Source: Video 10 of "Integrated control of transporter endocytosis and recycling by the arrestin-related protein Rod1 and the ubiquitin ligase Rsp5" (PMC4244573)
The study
The authors use live imaging in a microfluidics chamber to follow nutrient transporters in budding yeast (S. cerevisiae) when the carbon source changes, and test what Rod1, an adaptor of the ubiquitin ligase Rsp5, does in their trafficking. Jen1 is a plasma membrane transporter of monocarboxylates such as lactate.

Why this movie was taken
To follow newly synthesised Jen1 rather than Jen1 already at the cell surface. Jen1-GFP is placed under a galactose-inducible promoter. Cells are grown overnight in raffinose (label "Raff O/N"), given galactose for a short pulse to make Jen1-GFP, then given glucose (label "+GLC"). Left: wild type (WT). Right: rod1Δ, lacking Rod1. Top: Jen1-GFP (green), spinning-disk confocal, denoised. Bottom: DIC of the same cells. The printed clock runs from 0 to 98 min over 50 frames, about 2 min apart if evenly spaced; the caption gives 15 min galactose then 45 min glucose, which does not match this clock, so exact switch times are unsure. No scale bar is visible in the frames shown.

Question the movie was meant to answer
Where does newly made Jen1-GFP go over time once glucose is added, and does this differ between cells with and without Rod1?

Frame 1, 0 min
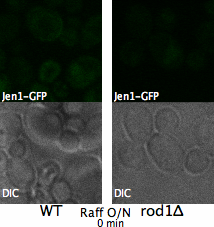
These budding yeast are poised to make Jen1 but have not visibly begun. Raffinose leaves the galactose promoter uninduced yet largely free of glucose repression, so galactose should switch it on quickly. Jen1, a multi-spanning transporter, is then expected to enter the ER, pass through the Golgi and reach the plasma membrane, where it imports lactate. From other work, glucose makes Jen1 dispensable: Rod1 is activated and recruits Rsp5, which ubiquitylates the transporter and sends it through endosomes to the vacuole for degradation. Because Jen1 comes here as a pulse, the experiment can ask whether glucose also redirects newly made molecules, and whether that needs Rod1.

At this baseline, neither strain shows a distinct plasma membrane outline, Golgi- or endosome-like puncta, or a filled vacuole. The cells carry only a faint, diffuse glow, probably autofluorescence or slight promoter leak; in one small wild-type cell it surrounds a darker centre, likely a vacuole excluding it. Wild-type cells glow slightly more than rod1Δ cells, but with almost no specific signal this says little about Rod1. DIC shows rounded to oval cells in both strains, some paired with smaller neighbours that may be buds. Later bright signal should therefore mostly report newly made Jen1-GFP.

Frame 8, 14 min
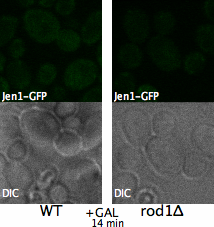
The cells are in the silent phase of galactose induction. By the printed clock, galactose arrived by 2 min, yet at least 12 min later neither strain shows a plasma membrane outline, ER ring or bright puncta. From other work, galactose must first enter the cell and bind Gal3, which frees Gal4 from Gal80. Jen1-GFP must then be transcribed, translated into the ER membrane and folded, and GFP needs further minutes to become fluorescent. Some Jen1 may therefore already exist unseen.

Both strains keep a weak, diffuse glow, which looks more even at 14 min. The darker centre in the small wild-type cell has become indistinct, but a small focal shift could explain this, so it is not evidence of Jen1 reaching the vacuole. Additional rod1Δ cells come into view at the field edge, probably by displacement rather than division. The lack of specific signal in both strains means Rod1's role remains untested, with glucose still to come.

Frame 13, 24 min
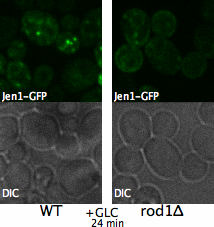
Newly made Jen1-GFP is now becoming visible and entering the membrane system, although glucose replaced galactose at about 16 min. Glucose shuts down GAL transcription, so the continuing rise probably reflects mRNA already made, plus folding and GFP maturation in molecules from the pulse.

In wild type, faint puncta appear at 18 min in two neighbouring cells and become brighter and more numerous by 22-24 min, with little continuous surface outline. These are probably Golgi or endosomal compartments; without a marker, Jen1 on its way out cannot be told from Jen1 diverted toward the vacuole. In rod1Δ, signal emerges around 20-22 min, and by 24 min several cells show a thin peripheral rim, consistent with plasma membrane delivery, though cortical ER could contribute. One also contains puncta, so punctate transit does not strictly need Rod1.

This is an early hint that Rod1 keeps new Jen1 from accumulating at the surface, but induction varies between cells and no vacuole has clearly filled.

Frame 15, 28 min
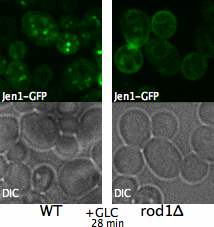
The two strains are now sending new Jen1 to different places, about 12 min into glucose. In wild type, more cells load Jen1-GFP into internal compartments: the large cell that was nearly diffuse at 24 min gains scattered puncta by 26-28 min. In its small, bright neighbour, a cluster resolves into two compact bodies, perhaps by endosome fusion or maturation, though puncta moving through the focal plane could look the same. No clear surface rim forms.

In rod1Δ, the rim sharpens in at least three cells, strengthening the case for plasma membrane delivery. Internal signal persists around darker centres, probably ER or Golgi cargo still in transit. A bright patch where two cells touch could be polarised secretion or simply two adjoining membranes.

Rod1 therefore probably limits surface accumulation, either by diverting Jen1 at the trans-Golgi/endosomes or by rapid endocytosis after brief surface arrival; these frames cannot separate the two. No vacuole has filled yet.

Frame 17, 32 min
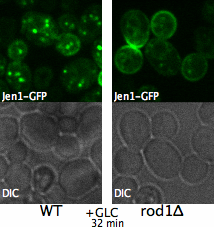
Jen1 reaching the surface now stays there in rod1Δ, while wild-type cells still hold most of theirs in internal compartments, about 16 min into glucose. In rod1Δ, the rim of the upper right cell rises from about one and a half to nearly twice its interior, as expected if ER and Golgi cargo is passing on to the plasma membrane. Interiors do not yet empty: in the lower cell of the touching pair, internal signal stays about level as its rim rises slightly, so supply from the ER and Golgi probably keeps pace with export. The bright contact patch becomes a crescent tapering along the upper cell's edge, which favours polarised secretion over merely doubled membranes. The dim central cell carries faint puncta without a clear rim; it began to brighten with its neighbours but gains signal slowly, so weak expression fits better than late induction.

In wild type, puncta brighten into fewer, more compact bodies in several cells, possibly maturing endosomes. However, the small bright cell now shows a partial rim, and a weaker edge appears in another small cell. Rod1 therefore does not completely block surface delivery, so endocytosis after arrival is a plausible source of some puncta. No vacuole has clearly filled.

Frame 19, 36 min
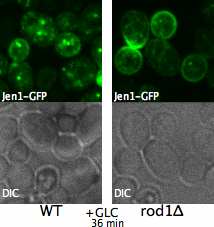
Wild-type cells keep cycling new Jen1 through mobile internal compartments, about 20 min into glucose, while some reaches their surface. The two small wild-type cells both show a thin rim together with bright internal bodies, so surface delivery and internal sorting probably run side by side. Puncta turn over quickly: the cell below the left small one loses its three bright bodies by 34 min and shows one by 36 min, as expected for Golgi or endosomes crossing a thin optical section. In the large upper cell, a hazy glow now outlines a dark round area beside the puncta. ER-borne Jen1 around the nucleus, or membranes around a vacuole that excludes GFP, would both look like this, and no discrete vacuole has clearly filled.

In rod1Δ, delivery to the surface is still under way. The rim of the upper right cell brightens by roughly a third in 4 min, and the crescent at the contact site strengthens along the upper cell's base, consistent with continued polarised delivery and slow removal. Only a few small puncta accompany the rims. The weakly expressing central cell still lacks a clear rim. Rod1's effect is therefore on how Jen1 is shared between surface and interior.

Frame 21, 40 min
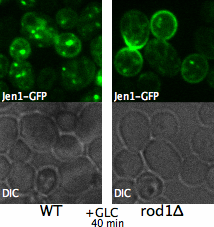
Wild-type cells are concentrating new Jen1 into fewer, larger internal bodies about 24 min into glucose, as expected if endosomes are clustering or fusing as they mature. In the bright small cell, three neighbouring bodies at 36 min draw together by 38 min and form one large, irregular body by 40 min. Close packing below the resolution limit would look the same as fusion. Its small neighbour also ends with one dominant body. Both keep thin rims, so surface Jen1 has not been cleared. In the large upper cell, a hazy mass with puncta in it grows beside the dark round area. It could be crowded ER and endosomes, or the first Jen1-GFP entering a vacuole; its texture is still too uneven to call a lumen.

In rod1Δ, rims hold or rise slightly and the crescent brightens, so delivery still outpaces removal. Small puncta come and go in the right-hand rimmed cell and the lower cell of the pair. These could be late secretory cargo or Rod1-independent internalisation: in other work, glucose still internalises some Jen1 without Rod1, through the arrestin Bul1 (PMC6387238). Either way, they do not visibly deplete the surface. The nearly dark cell that appears below has been carried in from the field edge and has barely made Jen1, so its lack of a rim says nothing about Rod1.

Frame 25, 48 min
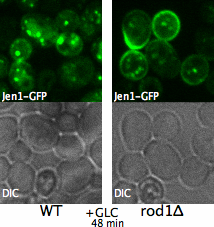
Wild-type cells keep new Jen1 in a dynamic endosome- or Golgi-like system about 32 min into glucose, and one may be starting to fill a vacuole. In the large upper cell, the hazy mass spreads and brightens through 44-48 min, with puncta along its lower margin, as expected if endosomes dock on a filling vacuole; crowded ER and endosomes could still look similar. In the bright small cell, the large body I read as possible fusion breaks up into several bodies by 46 min and regroups into two clusters by 48 min, so transient clustering now fits better than stable fusion. Its rim stays visible, so surface Jen1 remains. In the lower-left cell, a faint ring persists around a dark round area from 42 min. It could be the nuclear envelope, which is continuous with the ER that makes Jen1, or the membrane around a vacuole whose lumen still excludes GFP.

In rod1Δ, surface Jen1 is stable or still increasing. The crescent extends up the upper cell's free flank, where no neighbour touches it, and stays on that cell as its partner shifts aside, so it reflects polarised accumulation rather than doubled membranes. Several puncta become visible in the lower cell by 46-48 min. They could be late secretory cargo or Rod1-independent endocytosis, but the rim persists, so any internalisation is slow or balanced by recycling.

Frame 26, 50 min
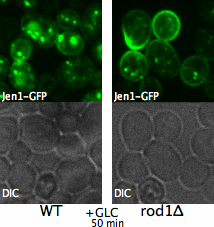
Wild-type cells now hold most new Jen1 in internal compartments about 34 min into glucose, and the total is close to its ceiling. In the large upper cell, the hazy mass gathers to one side with a row of bright bodies along its edge and a darker area beyond. This fits a vacuole lobe fed by docked endosomes, although crowded compartments remain possible. In the bright small cell, the looser of the two clusters tightens into one compact body beside a dark area, which fits repeated endosome clustering. Its rim stays clear, so some Jen1 is still at the surface. The lower-left cell loses its ring around the dark area and shows a hazy central glow. This could be early lumenal Jen1-GFP, but a different optical section is at least as likely.

In rod1Δ, rims and the crescent persist while compact puncta remain in the lower and right-hand cells. The central cell shows a faint edge as well as puncta, so even this weak expresser probably delivers some Jen1 to its surface. Loss of Rod1 thus leaves internal traffic running but favours surface retention.

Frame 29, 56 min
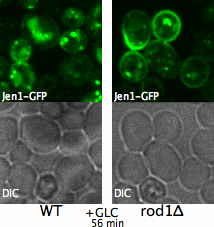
Wild-type cells may be starting to pass new Jen1 into the vacuole, about 40 min into glucose, while still holding much of it in mobile compartments. Total Jen1-GFP stops rising in both strains at 52-56 min, as expected once glucose has ended synthesis and the last molecules have matured; from here, changes mostly report sorting and loss. In the lower-left cell, the hazy glow spreads into a broad patch by 52 min, then persists as a side-lying area with puncta at its edge, next to a dark region. Its persistence makes my earlier explanation of a focus change less sufficient. The large upper cell keeps a similar diffuse patch, with bodies along its margin. Vacuole lumen fed by docked endosomes would look like this, but crowded endosomes or ER beside a nucleus or dark vacuole could too. In the bright small cell, bodies rearrange around a dark area and the rim begins to weaken.

In rod1Δ, the brightest-rimmed cell shows an internal body at 54 min that is larger by 56 min, perhaps clustering endosomes or late Golgi, or a structure moving into focus. Its rim does not visibly dim, and the neighbour's crescent persists, so internal accumulation without Rod1 does not amount to surface clearance.

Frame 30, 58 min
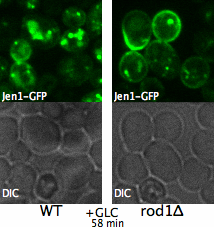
Wild-type cells are still reshuffling internal Jen1 about 42 min into glucose, and the identity of the hazy bodies stays open. In the lower-left cell, the side-lying patch becomes less distinct, leaving uneven signal around a dark centre. Crowded endosomes or ER around a nucleus or a vacuole that excludes GFP now fit at least as well as the lumenal delivery I suggested at 56 min. In the large upper cell, the bright mass stays in place and about the same size while a smaller part with a bright punctum looks separate; one frame of separation cannot decide between clustered compartments and lobes of one vacuole. In the bright small cell, several bodies gather along one side of a dark area, probably endosomes meeting near a vacuole, while its rim becomes faint. This may be the start of surface clearance, though focus could account for it.

In rod1Δ, the brightest-rimmed cell's irregular internal body becomes one smaller, compact body, so its growth at 56 min was transient. Puncta also redistribute in the right-hand cell, but rims and the crescent persist: internal compartments remain mobile without Rod1 while surface Jen1 is retained.

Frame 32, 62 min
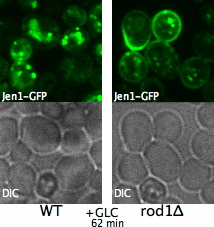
Wild-type cells are losing surface Jen1 as they gather it into discrete bodies next to dark compartments, about 46 min into glucose. In the bright small cell, the rim fades to a faint outline at 60-62 min while its bodies stay in a bright arc around a dark area, as expected if endocytosis is emptying the membrane into endosomes. In the lower-left cell, two compact bodies near the edge appear by 60 min and hold their place at 62 min, while its rim becomes less distinct. Its smaller neighbour gains puncta lined up toward their shared contact. If the two are mother and bud, these could be Golgi or endosomes recruited to the neck. In the large upper cell, the two parts seen at 58 min join again into a curved mass, consistent with touching lobes. The large cell on the right, which never formed a clear rim, has lost roughly half of the Jen1 signal it had at 42 min, without filling a bright body; degradation is likely, although movement out of the section could contribute.

In rod1Δ, the brightest-rimmed cell's single body gives way to several smaller ones, and puncta redistribute in two others. Its rim and the neighbour's crescent persist, but the right-hand cell's rim has begun to dim slightly, perhaps through slow Rod1-independent internalisation or bleaching.

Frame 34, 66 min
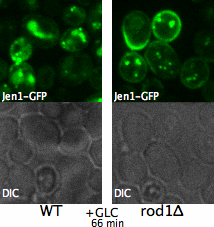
Wild-type cells show renewed, still tentative signs of Jen1 reaching the vacuole about 50 min into glucose. In the lower-left cell, a diffuse patch strengthens beside two compact bodies at 64 min and persists at 66 min as the bodies blur. The large upper cell's mass becomes a smooth, tapering crescent without its bright punctum. Both fit endosomes feeding a vacuole lumen, but membranes pressed around a dark organelle could look similar, and the fading DIC detail suggests some focus drift. The bright small cell's arc opens into separate groups with haze between them, while the small left cell keeps puncta at its neighbour's contact and shows a dark area that excludes Jen1, so any vacuolar delivery is uneven.

In rod1Δ, the lower cell's many puncta resolve into three larger bodies, probably clustering endosomes or late Golgi. The central cell's edge becomes clearer alongside its puncta, supporting surface delivery even at low expression. The brightest rim and the crescent persist, so most surface Jen1 remains in those cells. The right-hand cell's rim is thinner and now only slightly above its interior, so retention is not equally complete in every cell; the focus drift may exaggerate this.

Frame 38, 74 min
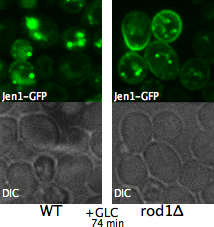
Wild-type cells are losing Jen1-GFP as well as concentrating it in compact internal compartments, about 58 min into glucose, as expected if surface and endosomal Jen1 is moving toward degradation in the vacuole. Signal above the pre-induction glow has dropped clearly below its 52 min peak. In the bright small cell, the remaining trace of a rim and the internal haze fade by 68-70 min, and a few dense bodies hold most of the signal through 74 min. This is sustained surface clearance, though focus drift may contribute. The large upper cell's crescent narrows in the middle into a rounded mass and a smaller tapering part; lobes of one vacuole or two touching compartments would both do this. The small left cell loses its puncta at the neighbour's contact by 70 min, then its dark area becomes indistinct; vacuolar entry or a different focal plane could explain this.

In rod1Δ, surface Jen1 starts to decline slowly. Puncta multiply in the brightest-rimmed cell as its rim loses nearly a fifth of its signal between 68 and 74 min, and the crescent weakens at the upper cell's base. Slow internalisation fits both, and bleaching may add to it. The right-hand cell's rim is now barely above its interior. Most surface Jen1 still remains in the brighter cells without Rod1.

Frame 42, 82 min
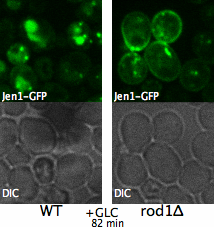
Wild-type cells are consolidating what Jen1-GFP remains around or inside large internal compartments about 66 min into glucose, with little left at the surface. By 80 min their signal above the pre-induction glow is down to about two thirds of its peak, and the large cell on the right is back near its starting level, so much of the pulse has probably been degraded. In the lower-left cell, a U-shaped band along one side develops compact bodies at 78-80 min, then gathers into a broad patch with puncta at its edge while the rest of the cell dims. Late endosomes delivering Jen1 to a vacuole would explain this, but endosomes clustered against its membrane could too. In the bright small cell, the dense bodies break into smaller ones and regroup, yet the clear rim does not return, which strengthens the case for surface clearance. The large upper cell's two parts rejoin, so they probably belong to connected or touching compartments.

In rod1Δ, the whole field has lost less than a fifth of its peak signal. The crescent and the brightest rim keep dimming, and the lower and right-hand cells have little rim contrast left, suggesting slow removal, though bleaching or focus could contribute. The central cell behaves differently: it keeps brightening, and an elongated internal body appears near its edge at 82 min, perhaps clustered endosomes or Golgi. Because it brightens while neighbours dim, bleaching alone does not set surface levels.

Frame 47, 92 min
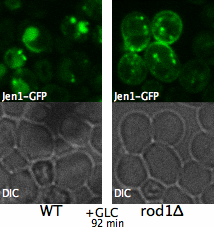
Wild-type cells now show their strongest evidence of Jen1 reaching the vacuole lumen, about 76 min into glucose. In the large upper cell, the mass rounds into a smooth, evenly filled body by 86-88 min and stays so through 92 min, while its tapering part thins to a curved band beside a dark area. The band could be a flattened vacuole lobe, and the dark area another lobe or the nucleus. The lower-left cell's patch also becomes smooth and compact, with mobile puncta at its edge, as expected if late endosomes feed a lumen where GFP outlasts Jen1. The bright small cell still holds clumped bodies, so delivery is uneven.

In rod1Δ, the central cell's elongated body gives way to scattered puncta by 84 min, as a bright patch forms where this cell touches the brightest-rimmed one. The patch stays through 92 min; local delivery is possible, but two adjoining membranes also add up. Several cells hold prominent puncta at 92 min, which slow Rod1-independent endocytosis or continuing Golgi traffic could explain. Rims stay visible on the upper, central and brightest cells but are weaker than at 82 min in the upper and brightest ones, and the right-hand cell's rim no longer stands out. No comparable filled body forms, so surface Jen1 can decline without Rod1 but is not visibly collected in a vacuole. Rod1 probably promotes vacuolar delivery as well as surface removal.

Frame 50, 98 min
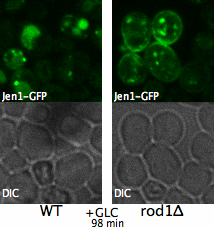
Wild-type cells end the movie with their remaining Jen1-GFP largely in vacuole-like compartments about 82 min into glucose, while several rod1Δ cells still hold much of theirs at the surface. Wild-type signal above the pre-induction glow is now less than half its peak, against nearly four fifths in rod1Δ, consistent with degradation that depends largely on Rod1. In the large upper wild-type cell, the rounded body and its thin band broaden toward each other by 94-96 min and form one smooth, notched body by 98 min. This fits lobes of one filled vacuole joining or coming into the same plane. The lower-left cell keeps its smooth patch with a bright body at the margin, probably a late endosome. In the bright small cell, a lobed cluster leaves one compact round body at 98 min, too brief to call a lumen; its small left neighbour still shows dark areas and puncta, so delivery remains uneven.

In rod1Δ, rims remain on the upper, central and brightest cells as puncta regroup into larger bodies, without a smooth filled compartment. The upper cell's crescent has dimmed into a nearly even outline, the brightest rim is about half as strong as at 68 min, and the right-hand cell has no distinct rim. Rod1 therefore appears to favour vacuolar over surface delivery, but these frames cannot distinguish direct Golgi diversion from rapid endocytosis.

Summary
Galactose induces a pulse of Jen1-GFP, which enters the secretory pathway; glucose then represses the promoter and, from other work, activates Rod1–Rsp5 ubiquitylation. Neither strain shows specific Jen1 signal through 14 min. It emerges at about 18–22 min, after the glucose switch at 16 min, presumably from earlier transcripts and maturing GFP, and peaks at 52–56 min in both strains.

In wild type, Jen1 appears mainly in Golgi- or endosome-like puncta, with thin rims in some small cells (32–56 min). In the bright small cell the rim fades at about 56–62 min. A hazy mass builds in the large upper cell from about 40 min and becomes a smooth, vacuole-like body by 86–98 min; others still hold puncta. Signal above the pre-induction glow falls to about 44% of its peak by 98 min, and the large cell on the right loses nearly all of its signal.

In rod1Δ, rims appear by 24 min and strengthen to about 44 min. Internal puncta become prominent later. Signal still stands at about 78% of its peak at 98 min, with no smooth filled compartment. Surface retention is not absolute: the brightest rim roughly halves after 68 min, the polarised crescent largely evens out, and the right-hand cell loses its distinct rim.

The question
The movie answers partly. After glucose, wild-type Jen1 is mostly internal (32 and 50 min), ends in vacuole-like bodies in some cells and is largely lost (98 min), whereas rod1Δ cells deliver Jen1 to the surface (32 min) and lose it slowly (66 and 98 min), alongside puncta. Rod1 therefore favours internal sorting and probably vacuolar delivery and degradation.

The route remains unresolved. Sparse wild-type rims fit either direct diversion from the Golgi or brief surface arrival followed by endocytosis. Another movie of this study shows Rod1 puncta overlapping the trans-Golgi marker Sec7 within 5 min of glucose, so sorting there is plausible. A review of other work reports that loss of Rod1 only partly impairs Jen1 internalisation and also hinders its later sorting to the vacuole (PMC6387238). No organelle markers identify the compartments here; dark round areas could be nuclei or vacuoles. Few cells are shown, expression varies, focus drifts and bleaching is unmeasured.

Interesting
1. One rod1Δ cell concentrates Jen1 in a crescent that spreads up its flank by 58 min and then fades at its base, largely evening out by 98 min. The opposite pole gains little, so slow removal fits better than lateral spread (moderate confidence; bleaching may contribute). Image a polarity marker with Jen1, then photobleach the crescent.

2. Without Rod1, puncta become prominent while some rims dim. Slow endocytosis through Bul1, an arrestin reported to act redundantly with Rod1 on Jen1 (PMC6387238), with partial recycling, could explain this. In another movie of this study, Jen1 made before glucose enters puncta in rod1Δ within 8 min, yet rims remain at 45 min (moderate confidence for traffic, low for its route here). Test with Sec7 and FM4-64 markers, an endocytosis block and rod1Δ bul1Δ cells.

3. The weakly labelled central rod1Δ cell keeps brightening until about 88 min, long after glucose should have stopped transcription and while its neighbours dim. Slow GFP maturation, a long-lived internal pool or refocusing could explain it (low confidence). Photoconvert the internal Jen1 during glucose treatment and collect z-stacks, with cycloheximide to stop new synthesis.

